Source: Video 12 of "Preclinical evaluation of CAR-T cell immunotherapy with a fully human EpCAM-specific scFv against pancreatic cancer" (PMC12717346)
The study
The authors build CAR-T cells directed at the surface protein EpCAM, with a CD28 or 4-1BB costimulatory domain, and test them on pancreatic cancer cells, including three-dimensional spheroids.

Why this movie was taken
It belongs to the spheroid co-culture series. Human BxPC-3 cancer cells (EpCAM positive) express GFP, shown in green over bright field. In the mixed version they are combined 5:1 with EpCAM-negative hTERT-HPNE cells carrying RFP, which the GFP-only videos do not display. T cells are unlabelled. This is most likely the mixed spheroid with control (untransduced) T cells at 4:1 effector to target, but the condition and the single or mixed type are not certain. Single panel, Incucyte live imaging every 4 h; printed clock 0 to 3 days; scale bar 600 µm.

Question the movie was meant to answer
What happens to the GFP-positive spheroid and the surrounding cells over three days of co-culture?

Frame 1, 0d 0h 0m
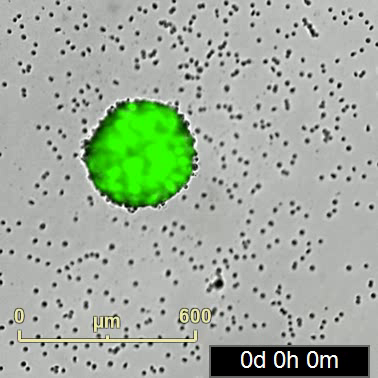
The BxPC-3 pancreatic cancer cells have assembled into a compact spheroid about 360 µm across. In other work BxPC-3 spheroids are compact, with tightly apposed cells and raised E-cadherin [PMC9028873], whereas EpCAM probably tunes cadherin and tight junctions rather than gluing the cells directly [PMC6125409]. Their cytoplasmic GFP is strong through most of the mass, so the tumour cells begin largely alive and intact, since a cell whose membrane ruptures leaks its GFP. The dimmer patches most simply reflect uneven depth and expression in this defocused image; they could be RFP-bearing HPNE cells only if this is a mixed spheroid.

The small round cells scattered singly and in short chains around it are most likely the T cells. They look rounded and mostly unclustered, as expected early in settling, and activated T cells would typically enlarge and gather into clumps; defocus prevents judging their size. Round bodies stud nearly the whole rim, but one frame cannot separate attached T cells from bulging tumour cells.

A CAR-T cell that binds EpCAM would form a synapse and deliver perforin and granzymes, killing from the surface inward. Untransduced T cells lack that receptor, so they should mostly ignore the tumour apart from some alloreactivity. The experiment asks whether the spheroid keeps its GFP and grows or goes dark, and whether the T cells mobilise. At this moment no damage is evident.

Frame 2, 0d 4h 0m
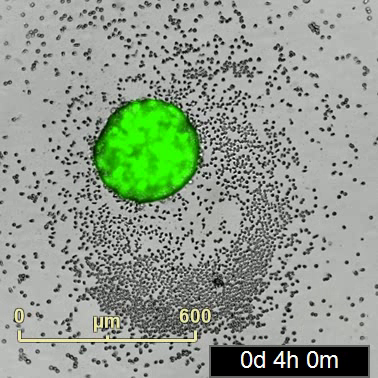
The T cells are mostly arriving by gravity. The small round cells on the floor rise about fourfold in 4 h, far faster than division allows, so most were still suspended or outside the field at the start. They pack into a dense crescent a few hundred micrometres to one side of the spheroid, probably where a curved well bottom and currents from adding the cells carried them. Because the crescent stands off from the tumour, it is poor evidence for homing. Some T cells between crescent and spheroid look elongated or teardrop-shaped, which may mean they have polarised and begun to crawl.

The spheroid keeps strong GFP and its rim now looks smooth instead of studded with round bodies. Its diameter is only about 2% smaller, and the first frame was out of focus, so tightening by junctions and cortical actomyosin is possible but barely supported. T cells border it without forming a thick cuff, and no killing is visible yet.

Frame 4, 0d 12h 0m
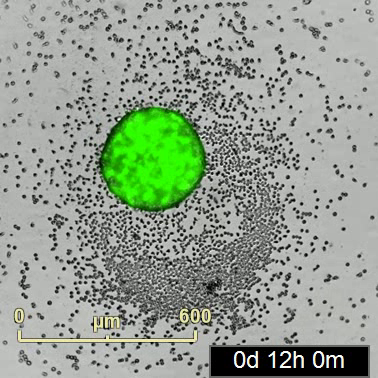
The T cells are still gathering, and now both they and the tumour are converging on a point between the crescent and the spheroid. The crescent's outer edge draws inward, its gap partly fills with cells, and the spheroid slides roughly 30 µm toward it, while many scattered cells farther out barely move. Convergence on a spot outside the tumour fits slow settling toward the low point of a curved well better than chemotaxis, though crawling or cell contacts could contribute.

The BxPC-3 cells show no sign of being killed: the spheroid holds its size at about 350 µm, its rim stays smooth and GFP remains strong. Dim patches largely travel with the mass, suggesting it slid as a unit with little internal rearrangement.

A few dark clumps within the T-cell field could be early activation clusters or just crowding. T cells touch the rim without building a cuff, consistent with weak recognition but not yet proof of it.

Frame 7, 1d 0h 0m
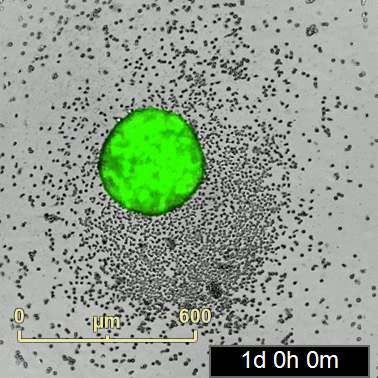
The T cells are now moving off the crescent into the gap beside the spheroid rather than packing tighter where they landed. Over these 12 h the dense crescent loosens, while the outer extent of the T-cell field hardly changes, so this is mainly an inward redistribution. Undirected crawling could level the density without attraction to the tumour, but continued drift toward the low point of the well would also carry cells inward, and the movie does not separate the two.

The extra proximity has not become an attack. T cells along the spheroid's near side become about half again as dense, but they form no thick cuff and leave no notch in its rim. The BxPC-3 cells keep bright GFP, and the dim patches largely hold their places, so the mass is intact with little internal rearrangement. It is about 2–3% larger in both width and length, a first hint of enlargement, though brightening GFP can push the apparent edge outward. Its slide slows to about 10 µm.

One T-cell clump persists and a small second one has appeared, perhaps from limited activation or simple adhesion. Weak tumour recognition fits, but delayed killing is still possible.

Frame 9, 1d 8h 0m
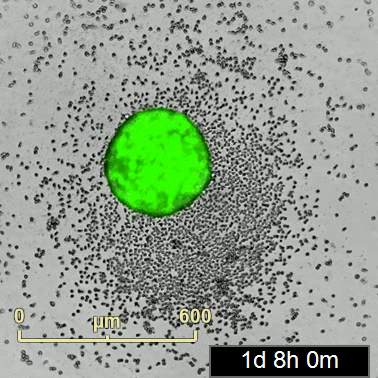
The T cells keep mixing while the tumour mass stays intact. The gap beside the spheroid is now filled, and some cells near it look elongated or teardrop-shaped, which would fit polarised, migrating lymphocytes, although touching pairs look similar at this resolution. The darkest clump within the dense field loosens, which weakens the earlier idea of sustained activation clustering. An outlying clump disappears while a similar one appears roughly 135 µm nearer the spheroid; if it is the same clump, it drifted or crawled there within about 4 h.

A few more T cells sit along the spheroid's upper rim, still without a layered cuff, so they are probably meeting the tumour by chance. The BxPC-3 mass adds about 1% to its diameter, bringing it to roughly 3% above its 12 h size, and most of its slight shift is shared by distant cells, so it is mainly the field that moved. The main dim patches persist while some small central ones fill in, perhaps through GFP accumulation, although the display is near saturation. The tumour cells show no killing and possibly slow growth.

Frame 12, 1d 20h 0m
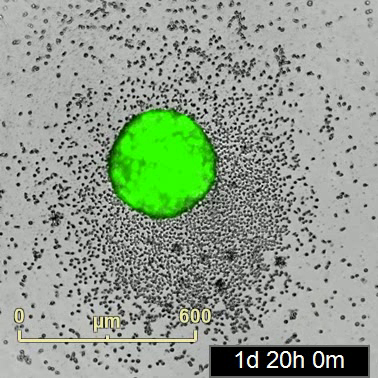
The T cells are now gathering into small clusters while their field spreads outward. Two or three dark aggregates in the dense zone become more compact and distinct, and another appears near its outer edge, though an older clump farther out has loosened into a string. I was therefore too quick at 1d 8h to discount clustering. Low-level activation through alloreactivity or residual culture stimulation, with LFA-1–ICAM-1 adhesion as in other activated T cells [PMC6143661], could cause it, but so could simple stickiness. T-cell enlargement or division is not evident.

T cells now border more of the rim, including its upper side, yet form no cuff and leave no notch. The BxPC-3 mass gains about another 1% in diameter, so it is now about 4% wider than at 12 h: a slow, steady enlargement that fits modest growth, partly exaggerated by brightening at the edge. Its dim patches shrink somewhat, probably from GFP accumulation, though display saturation and depth limit that reading. No killing is visible.

The spheroid slides another 20 µm or so toward the dense T-cell zone, mostly in the last 8 h, while distant cells stay put. Its drift had slowed rather than ended, and passive settling or crowding could move it without tumour-cell migration.

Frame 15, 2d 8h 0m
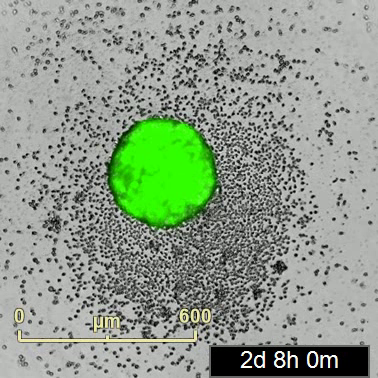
The T cells keep spreading and re-forming small clusters, while the tumour still shows no loss. Their field widens modestly around the spheroid, most clearly along the flank farthest from the original crescent. The compact clump at the outer edge of the dense zone lasts all 12 h and an outlying clump gets larger, but aggregates inside the zone blur and one appears in a new place, having moved or newly formed. Only a few clusters are therefore stable. This fits weak, reversible adhesion or limited activation better than the broad clumping expected of strongly stimulated T cells, and no marked enlargement or proliferation is evident.

The BxPC-3 mass keeps its GFP, the main dim patches hold their places, and another 1% or so of diameter makes it about 5% wider than at 12 h. Its upper shoulder becomes slightly flatter early in the interval and stays so. With no notch, shed cells or GFP loss there, uneven tension, slight tilting or crowding is likelier than killing. Part of the spheroid's shift is shared by distant cells; only about 10–15 µm is its own continued drift.

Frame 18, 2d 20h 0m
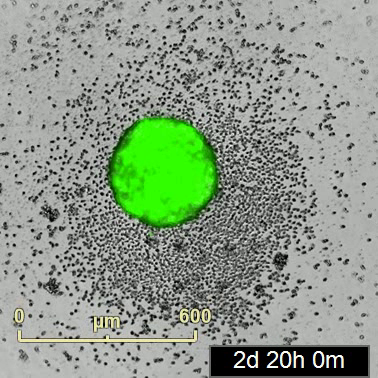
The tumour remains intact after almost three days, but a small GFP-positive body, roughly the size of one cell, now lies just outside its rim beside a T-cell cluster. It appears only in the last 4 h. It may be a shed BxPC-3 cell or fragment, or debris held by a T cell, and a single event could be ordinary loss or an isolated kill. In the study's movies where the tumour is killed, GFP dims across the whole spheroid over one to two days and goes almost dark by this age without the mass shrinking. Retained GFP is therefore the strongest sign against widespread killing here. The mass is now about 7% wider than at 12 h, with no notch or T-cell cuff. The flattened upper shoulder persists. Measured against distant cells, the spheroid slides almost 20 µm farther toward the dense T-cell zone.

The T cells keep clustering in the sparse outskirts. The compact clump at the dense field's edge and the outlying one both last the full 12 h, while a loose string becomes a rounded cluster mainly in the last 4 h. That is too fast for division, so the cells probably gathered or a clump moved in. Clusters away from the tumour also form, larger and more numerous, where the tumour is being killed, so their position alone does not separate limited activation or T-cell adhesion from EpCAM recognition.

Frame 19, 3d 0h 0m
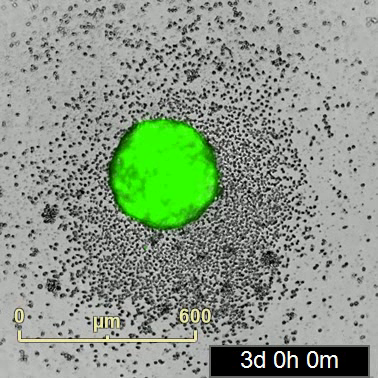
The BxPC-3 spheroid ends three days intact, with strong GFP, its dim patches in place and no measurable size change in this last 4 h; it stays about 7% wider than at 12 h. It drifts only about 5–7 µm farther toward the dense T cells, and its rim shows no notch or thick cuff. A small dark knot on the side facing the dense field may be a few attached T cells, but the rim there is not eroded.

The small GFP-positive body now lies roughly 45 µm farther out, if it is the same one, and looks smaller and fainter. The T-cell cluster beside it stayed near the rim, so that cluster was not holding it. A crawling T cell could have carried it, or it could be drifting debris; its fading fits a dying cell or fragment.

The T-cell clump at the dense field's edge moves about 40 µm inward and loosens, supporting reversible adhesion, while the outlying clumps persist. Overall, this is consistent with untransduced T cells that remain motile but rarely recognise the tumour, though the movie alone cannot confirm the condition.

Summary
BxPC-3 cells form a cohesive spheroid whose cytoplasmic GFP reports intact tumour cells, while unlabelled T cells could damage it only by contacting and recognising them. T cells settled mainly in the first 4 h, already packed into a crescent beside the spheroid. By 1d they had filled the gap without widening their field; from about 1d 8h the field spread, covering roughly 40% more area by 3d. Small clusters formed, moved and loosened through 3d.

The spheroid measured about 360 µm at the start and 2% less at 4 h, a difference within the uncertainty of a defocused first frame. From 12 h it enlarged slowly and steadily, ending about 7% wider than at 12 h and 5% wider than at the start; brightening GFP may exaggerate this slightly. Measured against distant cells, it also slid about 95 µm toward the dense T cells between 4 h and 3d. T cells touched its rim but built no thick cuff and left no notch. One small GFP-positive body appeared outside it by 2d 20h.

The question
Over three days the GFP-positive spheroid survives with strong signal and enlarges slightly, while the T cells settle, redistribute and form scattered clusters without mounting a visible attack. The 12h and 3d frames show this best; 1d 8h and 2d 8h show T cells against the rim without erosion.

The study's other movies sharpen the reading. Where the tumour is killed, GFP fades through the whole spheroid and is nearly gone by 3d, although the mass does not shrink; here GFP is retained, as expected of control T cells. T-cell numbers are clearly lower than in another GFP-only well with a surviving spheroid and close to a sparse well where the tumour was killed. The number and the early settling pattern make a single spheroid with control T cells at 2:1 likelier than the mixed 4:1 condition, but this is inference. Near-saturated GFP could still hide modest internal death.

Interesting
First, the tumour mass slowly enlarges beside T cells. Slow proliferation is the simplest explanation, though flattening, attached T cells or edge brightening could mimic part of it. Confidence is moderate. Three-dimensional volume measurements, EdU labelling and a spheroid without T cells would test it.

Second, T cells cluster away from the tumour, most clearly in the outlying clumps at 2d 8h and 3d. Larger, more numerous clusters form in wells where the tumour is killed, but some also form in the other well with a surviving spheroid, so clustering alone does not report recognition. Residual activation with LFA-1–ICAM-1 adhesion, known to hold activated T cells together [PMC6143661], is possible. I am confident that clusters form, but not of the cause. CD69 and CD25 staining, LFA-1 blockade and T cells alone would separate these.

Third, dim patches near one flank persist while many others fill in between 12h and 3d. They could mark low-expressing tumour cells, local death, or HPNE cells if the spheroid is mixed, with brightening elsewhere from GFP accumulation. Confidence in any one explanation is low. RFP imaging, a viability dye and unsaturated optical sections would distinguish them.

